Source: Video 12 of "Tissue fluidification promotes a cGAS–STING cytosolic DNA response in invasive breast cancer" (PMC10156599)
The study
The authors use densely packed monolayers of MCF10.DCIS.com cells, a human model of ductal carcinoma in situ, with or without doxycycline-inducible RAB5A (a small G protein that regulates endosomes). They study cell motion, nuclear mechanics and signalling by the cytosolic DNA sensor cGAS and its adaptor STING.

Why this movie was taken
It is an invasion test. Confluent monolayers were scratched with a pipette tip and the wound coated with Matrigel before filming. Six label-free transmitted-light panels (10× objective; no fluorescent marker). Top row, control cells (CTR); bottom row, RAB5A cells. Left to right in each row: no inhibitor label (vehicle in the paper), H151 (STING antagonist, 4 μg/ml), RU.521 (cGAS inhibitor, 7 μg/ml). One picture every 15 min, stated as 48 h; no printed clock, and the frame count suggests slightly longer. Scale bar 150 µm (top left panel).

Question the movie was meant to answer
How do the cell sheets behave at the Matrigel-coated wound, and does this depend on RAB5A or on either inhibitor?

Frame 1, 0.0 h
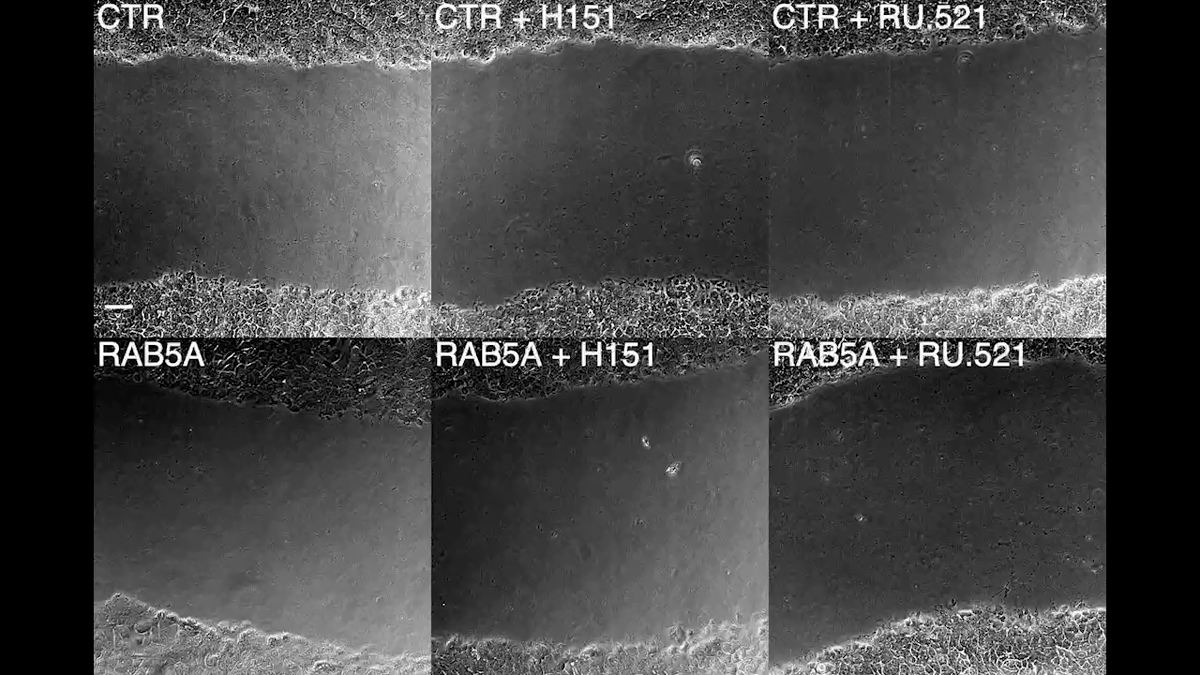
These are dense sheets of DCIS-like breast epithelial cells, each cell bound to its neighbours by cadherin junctions and crowded enough that, in monolayers like these, movement is normally jammed. A scratch gives the border cells a free side. Ordinarily they would polarise, extend lamellipodia and pull followers across, but here Matrigel, a laminin- and collagen IV-rich gel, covers the space, so cells must push through it, remodel it or squeeze beneath it to advance. Earlier work showed that raising RAB5A speeds internalisation of the EGF receptor and turnover of E-cadherin and restores flowing, collective motion to jammed sheets (PMC12442610). Such motion may strain nuclei and expose DNA to cGAS, which makes cGAMP and activates STING. RU.521 and H151 block these two steps, testing whether the pathway contributes to invasion.

At the start, no sheet shows a sign of advance: cobblestone cells end abruptly at gently wavy, finely ragged margins, with no strands or leader cells clearly projecting. The gap, about 1.1 to 1.3 mm wide and narrowest in the untreated control, is empty apart from a few isolated bodies, probably detached cells left by scratching. The margins' slants and bulges probably reflect the pipette's path. No condition has yet separated from another, and this label-free view cannot report RAB5A level or cGAS–STING activity.

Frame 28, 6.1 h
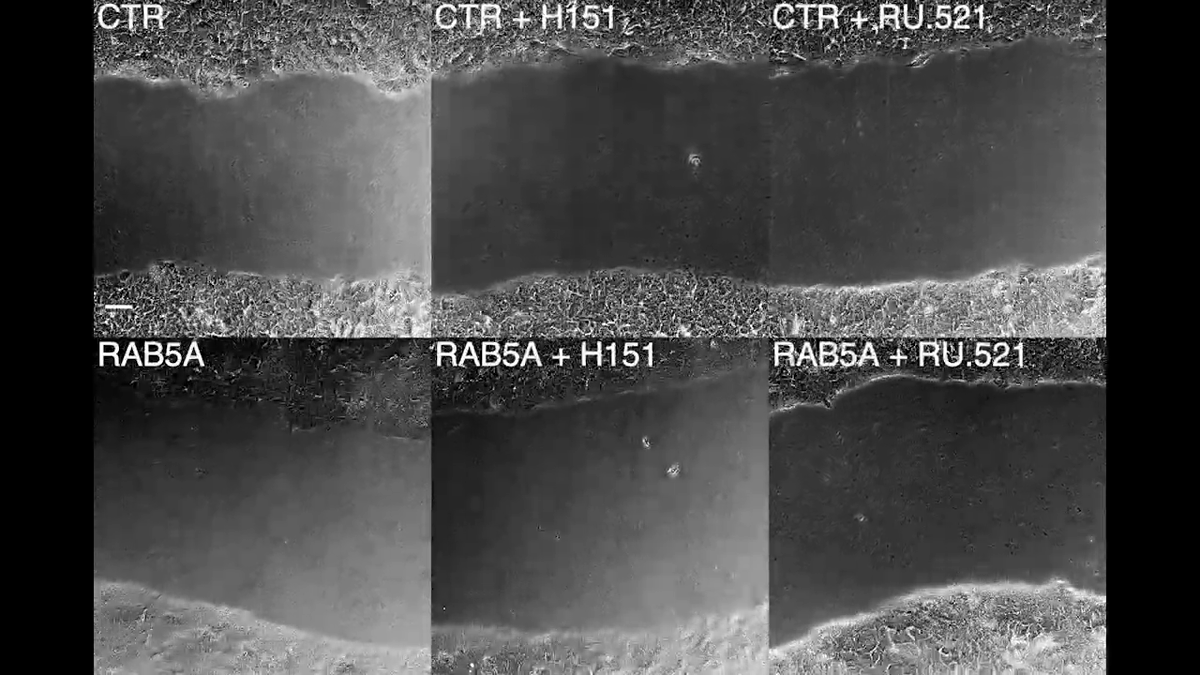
All six sheets have begun to advance as continuous fronts. Their margins stay nearly still for the first two hours or so, then creep inward, by anything from almost nothing to roughly 140 µm along different stretches at 6 h. The lag probably covers the time border cells need to polarise, engage laminin and collagen through integrins and build protrusions. The ragged scratched edges become smoother, often with a bright rim, suggesting that cells remain coupled by their junctions and possibly share an actomyosin cable; a thicker margin pressing against the gel could also give that rim. No strands or single cells enter the matrix, so this may be crawling beneath Matrigel, or spreading as crowding relaxes, rather than invasion through it.

The control sheet's upper margin develops broad lobes, and RAB5A + RU.521 a small notch, hinting at uneven local advance. The isolated bodies in the gap stay put, so the narrowing is not drift. Control gaps narrow by about 100 µm with or without inhibitor; RAB5A + RU.521 narrows most, about 200 µm, and the other two RAB5A gaps least. The order follows neither RAB5A nor a drug consistently, so no RAB5A or cGAS–STING effect is evident yet.

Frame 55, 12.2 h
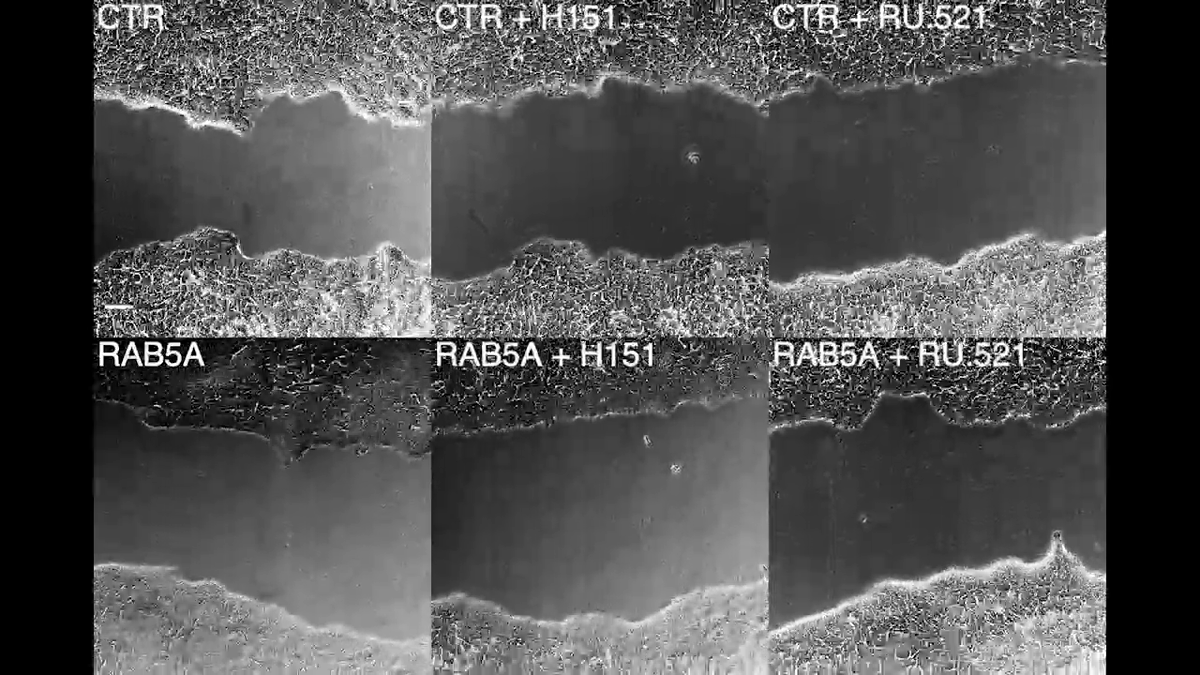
The sheets keep advancing, and faster than before, but different stretches of each border now move at different speeds, so margins that had smoothed are becoming scalloped. Control cells push out broad multicellular lobes; in RAB5A + RU.521, the flanks of the upper margin overtake a lagging segment and leave a flat-topped bay. Probably a few border cells gain traction or clear matrix sooner and draw neighbours along through their junctions, while local crowding or gel thickness could also explain the unevenness.

The clearest case is the lower RAB5A + RU.521 margin, where a low bump sharpens into a point by about 8 h and lengthens to roughly 150 µm as its base broadens with followers. A small body at its tip could be a leader cell or a detached cell met by the front. Otherwise invasion remains blunt and cohesive.

Most margins gain about 100–200 µm, the lower RAB5A margin somewhat less, about 65–120 µm. By 10–12 h, gaps in the two groups narrow at overlapping rates, about 40–65 µm per hour in controls and 50–70 with RAB5A, and the control gap is the smallest, partly because it started so. RAB5A therefore gives no clear advantage yet, and neither inhibitor stops advance.

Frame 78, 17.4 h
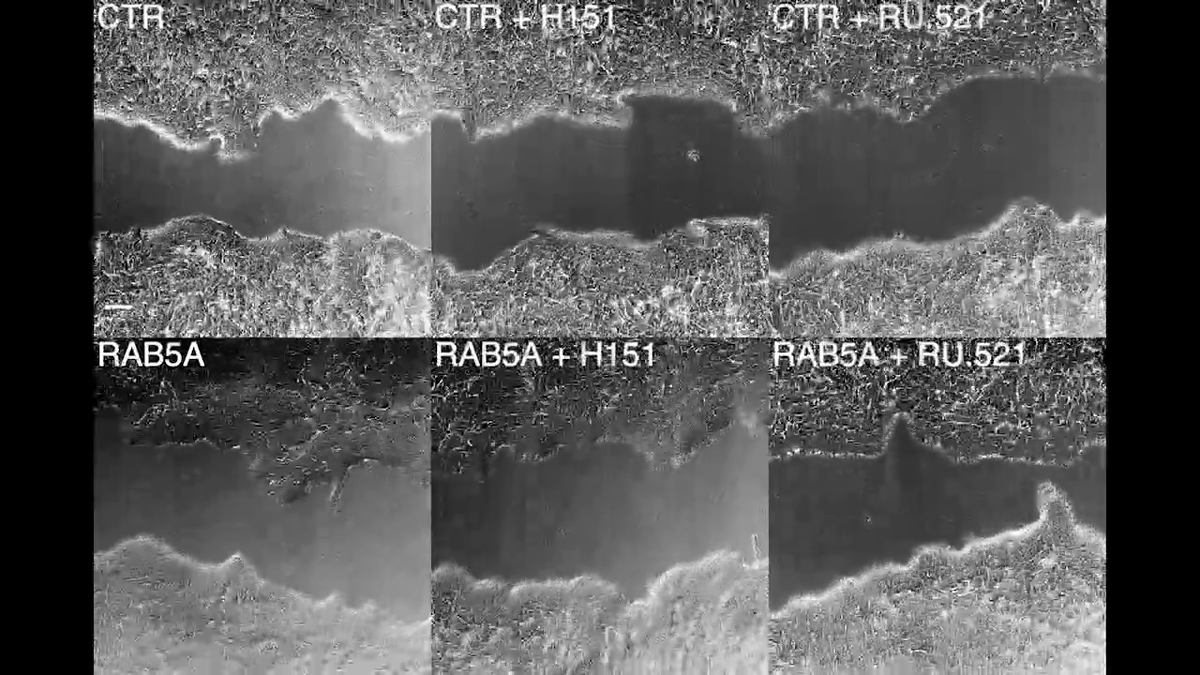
RAB5A cells now pull ahead in speed and show their first branching strands. At about 14 h, the blunt point on their upper margin opens into several slender multicellular projections, with elongated cells and gel-filled gaps between them. Cells there have probably loosened their junctions and are pulling or digesting paths through the matrix, rather than advancing as one coupled edge. The lower RAB5A margin also moves and forms small peaks.

RAB5A + H151 cells lose their smooth upper edge and take in both isolated bodies in their path, while a thin spike lengthens from the lower margin. In RAB5A + RU.521, the lower finger gains roughly 250 µm and thickens as followers enter; its tip body travels forward, favouring a leader cell. Opposite it, flanking cells squeeze the bay into a notch.

Controls still advance as broad lobes and steps, but they are slowing: by 15–17 h their gaps narrow by about 30–40 µm per hour, while the three RAB5A gaps narrow by about 55–85. So RAB5A seems to change both how cells invade and how well they keep up speed, and neither inhibitor alone suppresses this so far, though each condition is one field.

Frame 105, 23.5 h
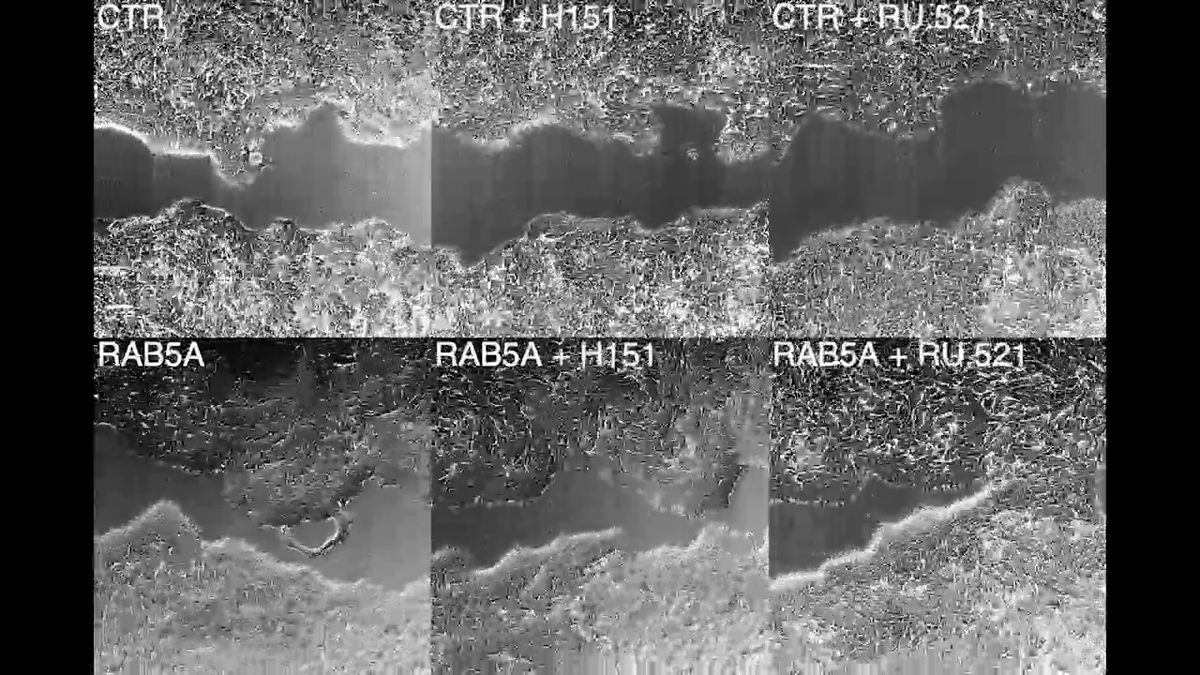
RAB5A sheets widen their lead over controls: the upper margins of both inhibitor-treated RAB5A panels gain roughly 250 µm in places, while much of the control edge gains only about 50–100 µm. In RAB5A + RU.521, the finger meets the opposite sheet at about 19 h. The bridge then widens, almost closing that side and leaving a tapering wedge, probably as contact builds new junctions and neighbouring cells zip in behind. Flanking cells nearly fill the notch.

RAB5A cells fill in between their slender projections, producing a broad lobe. One strand lengthens, then bends back into a hook by 20–21 h, perhaps because its tip meets stiffer gel or turns toward neighbours. RAB5A + H151 grows a broad lobe that nearly touches the opposite margin, while its thin spike hardly moves and may not be an invading strand.

Control gaps remain open, with roughly 30–40% of their starting area left against 5–17% in RAB5A fields; the widest is control + RU.521, which also started widest. Neither inhibitor visibly suppresses the RAB5A advance, so cGAS–STING may be dispensable for this gap closure.

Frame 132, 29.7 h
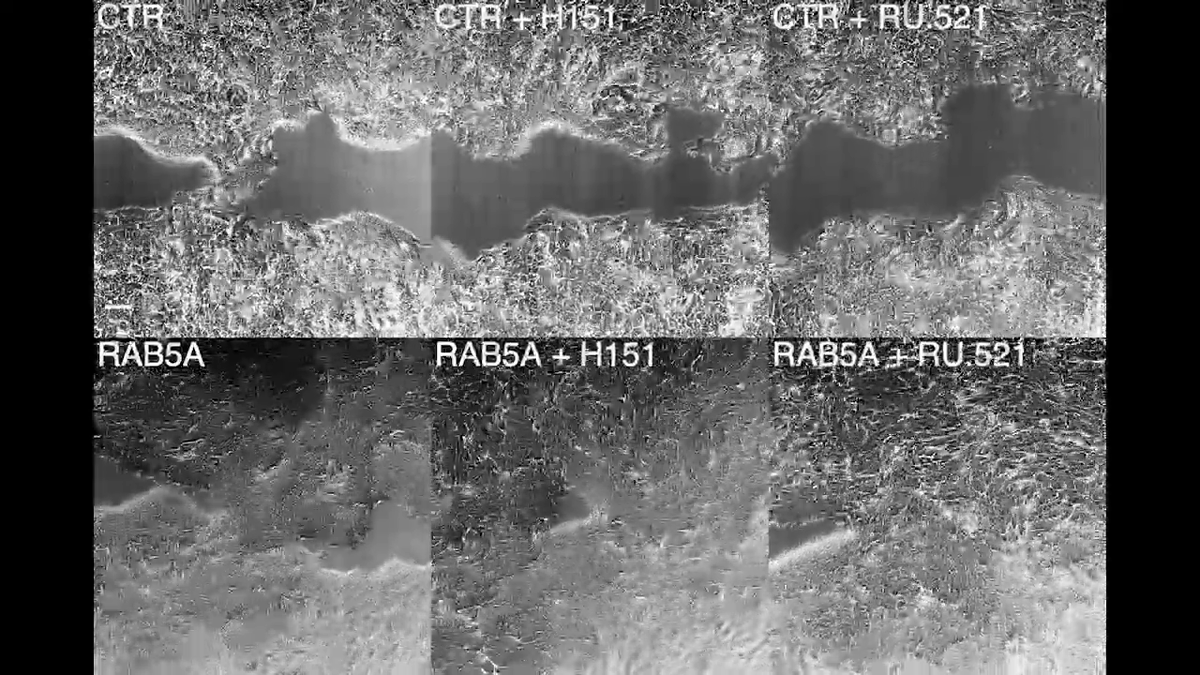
RAB5A cells now join their sheets across most of the wound, with or without either inhibitor. In RAB5A + RU.521, the open wedge's tip retreats about 800 µm, while its margins advance only roughly 100 µm each. This suggests zippering: converging cells meet, probably build new junctions and bring the next neighbours into contact. RAB5A + H151 cells bridge by about 25 h, leaving only a small pocket. In RAB5A alone, the central lobe meets the opposite sheet by about 27–28 h and absorbs the hooked strand, splitting the gap into two pockets.

Control cells make their own bridge at about 27–28 h, where one lobe was already close, but most control margins move 50 µm or less. Bridging therefore does not require RAB5A; sustained advance makes the difference. Control + RU.521 stays widest. RAB5A probably keeps cells rearranging and followers moving up, although proliferation may contribute, and this view cannot confirm that either drug blocked its target.

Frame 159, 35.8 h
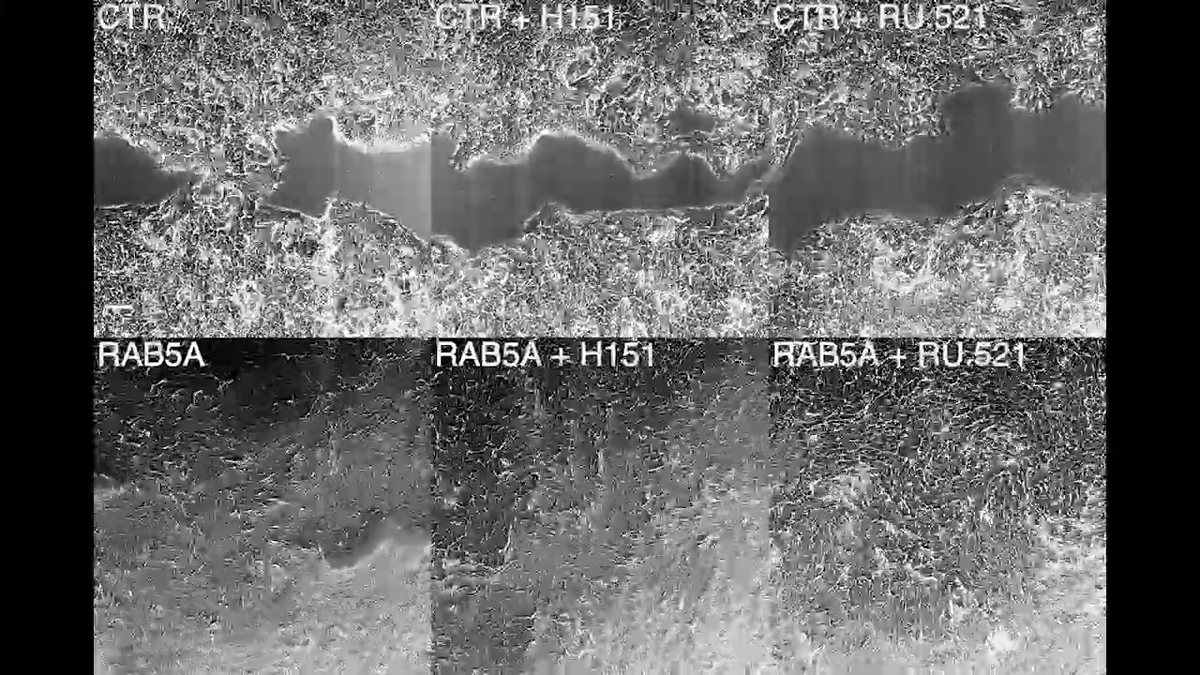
RAB5A cells finish closing the visible wound in both inhibitor-treated fields. With H151, the last pocket seals by about 32 h; with RU.521, the wedge closes by about 34–35 h, its tip zipping back roughly 100 µm per hour as opposing cells meet. The bright free rim disappears and no seam is recognisable, consistent with new junctions joining the sheets. RAB5A cells without inhibitor seal one pocket to a sliver at the field's edge by about 33 h, while the other shrinks but remains open. This order may reflect starting geometry rather than faster closure with the drugs.

Control cells widen their bridge from roughly 200 to 400 µm, so zippering works here too, but most of their margins barely advance. In control + H151, converging lobes pinch off a small side bay; control + RU.521 scarcely changes. RAB5A therefore probably sustains cell supply to the front, whereas control sheets stall. Neither inhibitor prevents closure, though passage through Matrigel rather than beneath it remains unproven.

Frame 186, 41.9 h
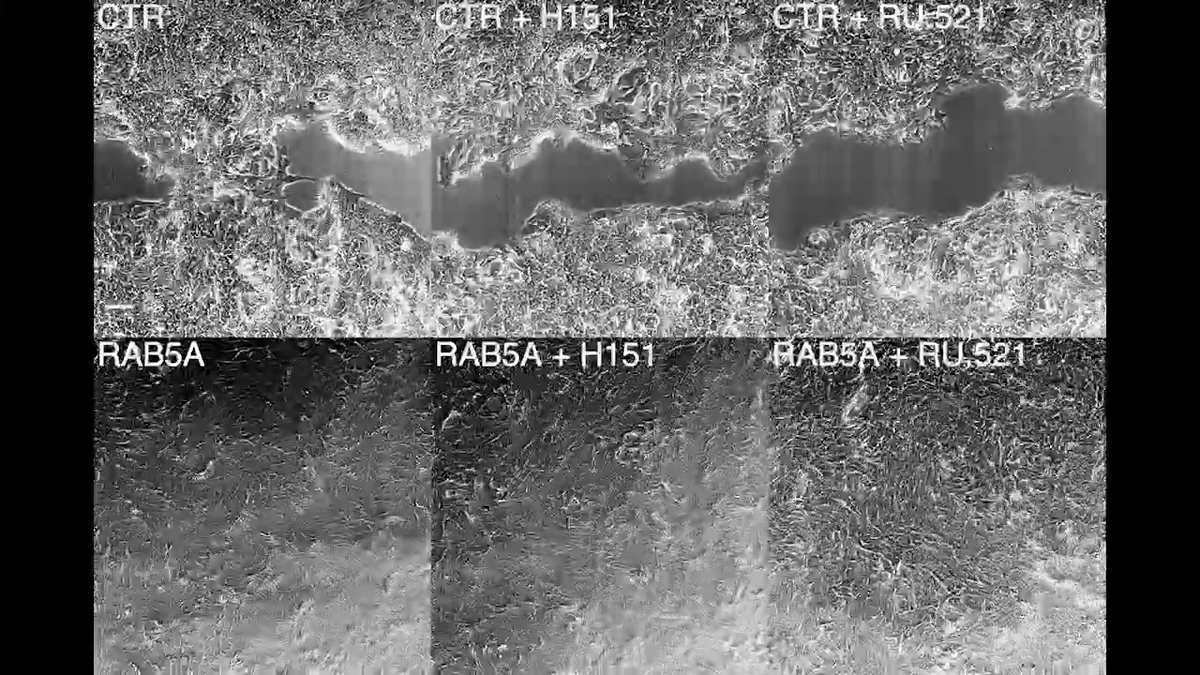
RAB5A cells without inhibitor now fill their last visible pocket: it narrows to a faint crease by about 39 h and has no recognisable free edge by 42 h. All three RAB5A fields are therefore continuous across the former wound, and the two inhibitor-treated sheets stay closed, so the joins hold. This uninhibited sheet finishing last does not show that the drugs speed closure, since starting geometry differed.

Control cells keep zippering from their bridge, which widens from roughly 400 to 600 µm. A thin cell strand also pinches off a small pocket beside it, while margins farther away barely advance. In control + H151, cells fill the isolated side bay by about 39 h, yet the main gap remains; control + RU.521 is still nearly stalled. Control cells can thus close small, cell-ringed spaces, but probably lack the sustained rearrangement and follower supply needed for broad gaps. Neither inhibitor visibly blocks the RAB5A response.

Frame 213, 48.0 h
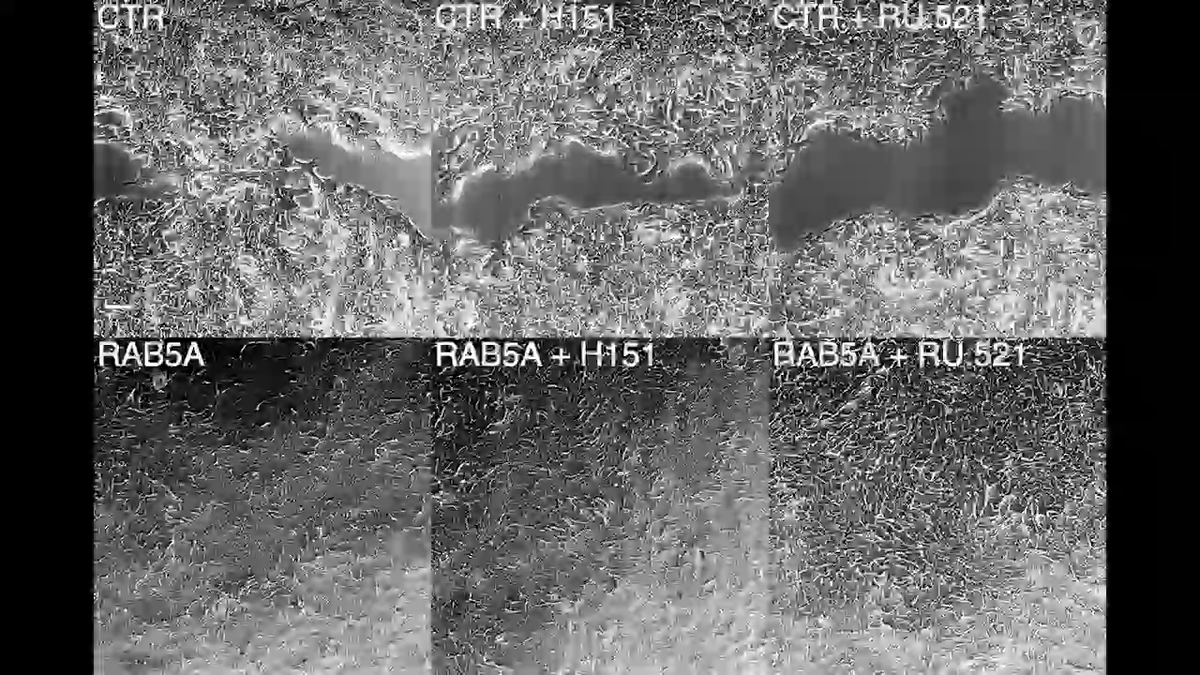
Control cells spend these last hours mending small, cell-ringed spaces while their broad fronts creep or stand still. The pocket beside their bridge shrinks to about half its width by 46–47 h and leaves only a faint trace in the coarser final pictures, probably because cells all around its rim crawl, or contract a shared actomyosin edge, toward each other. Elongated cells fan out from the bridge, perhaps aligned by tension across the join. The bridge itself hardly lengthens now, so zippering has slowed. Control and control + H151 cells still shrink their remaining gaps by about a quarter to a third, though this is only about 6–7 µm of narrowing per hour; in control + H151 the narrow end also shortens by about 100 µm. Control + RU.521 barely moves.

All three RAB5A sheets stay continuous, with no gap reopening. In these fields, RAB5A thus goes with sustained collective advance and complete closure, and neither cGAS nor STING inhibition prevents it. The wider control + RU.521 gap might reflect the drug or local geometry; one field cannot decide. Closure also cannot show whether cells passed through or beneath Matrigel, or separate migration from proliferation.

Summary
Densely packed, junction-coupled epithelial cells gain a free side at the scratch, then polarise, grip matrix and draw followers forward. After a lag of about two hours, all six sheets advance cohesively by 6 h, and their margins become scalloped by 12 h as local groups outpace their neighbours. The groups then part: control gaps, narrowing by about 40–65 µm per hour at 10–12 h, slow to 30–40 by 15–17 h and below about 20 after 24 h, while RAB5A gaps narrow by 55–85 at 15–17 h. Uninhibited RAB5A cells form slender, branching strands at about 14–17 h, and a finger in RAB5A + RU.521 crosses the gap by about 19 h. Opposing sheets meet and zip together, probably by building new junctions. The RAB5A wounds close by about 32–33 h with H151, 34–35 h with RU.521 and 39–42 h without inhibitor, and remain closed. Uninhibited control sheets bridge at 27–28 h, yet all three control gaps remain at 48 h: roughly 90% of the starting area is covered in control and control + H151, and two-thirds in control + RU.521, which stands still from about 30 h. RAB5A probably sustains movement by keeping cells rearranging and followers arriving, although this view shows neither junction turnover nor division.

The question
The movie answers partly. All sheets advance mainly as cohesive fronts, but only the three RAB5A fields close completely, despite starting gaps similar to controls. The 12.2 h frame shows no clear RAB5A advantage; RAB5A leads in speed by 17.4 h and in closure by 23.5 h, and 35.8 and 48.0 h show the clear contrast. Neither H151 nor RU.521 prevents RAB5A closure, so cGAS-STING signalling appears dispensable for this movement if the drugs hit their targets, which is not shown. Control + RU.521 keeps the widest gap, but it also started with the widest control gap, and a drug effect cannot be separated from local variation with one field each. In the paper's companion wound movie, whose caption mentions no Matrigel, RAB5A sheets close by roughly 8 h and all three controls by roughly 14–18 h. The gel therefore probably slows both groups and leaves controls unfinished, but whether cells go through or beneath it remains unproven.

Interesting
The RAB5A advantage appears late here: controls keep pace until 12 h, then slow while RAB5A sheets hold or gain speed. In the companion wound movie RAB5A sheets lead within about 5 h, so the gel may mask their early advantage. RAB5A may sustain follower supply, or strengthen matrix grip; in spheroids of these cells it speeds focal adhesion turnover, and in monolayers it raises integrins α2, α5 and β1 (PMC12442610). I am fairly confident of the timing in these fields, less of the cause. Replicate velocity maps reaching deep into coated and uncoated sheets, with division or β1 integrin blocked, would test it.

A travelling body leads the RAB5A + RU.521 finger, and uninhibited RAB5A cells send out branching strands. These may be leader-led matrix paths, with moderate confidence; inhibitor dependence is unknown. Confocal imaging with mosaic nuclear labels and fluorescent Matrigel, plus protease inhibition, would show who leads and whether gel is degraded.

Control cells close small, cell-ringed spaces while broad fronts creep or stall, so geometry may matter: a shared actomyosin ring or crawling from all sides could suffice. Closure of the side bay is clear, the mechanism speculative. Micropatterned gaps of set size, myosin imaging and laser cuts of the rim would distinguish these.

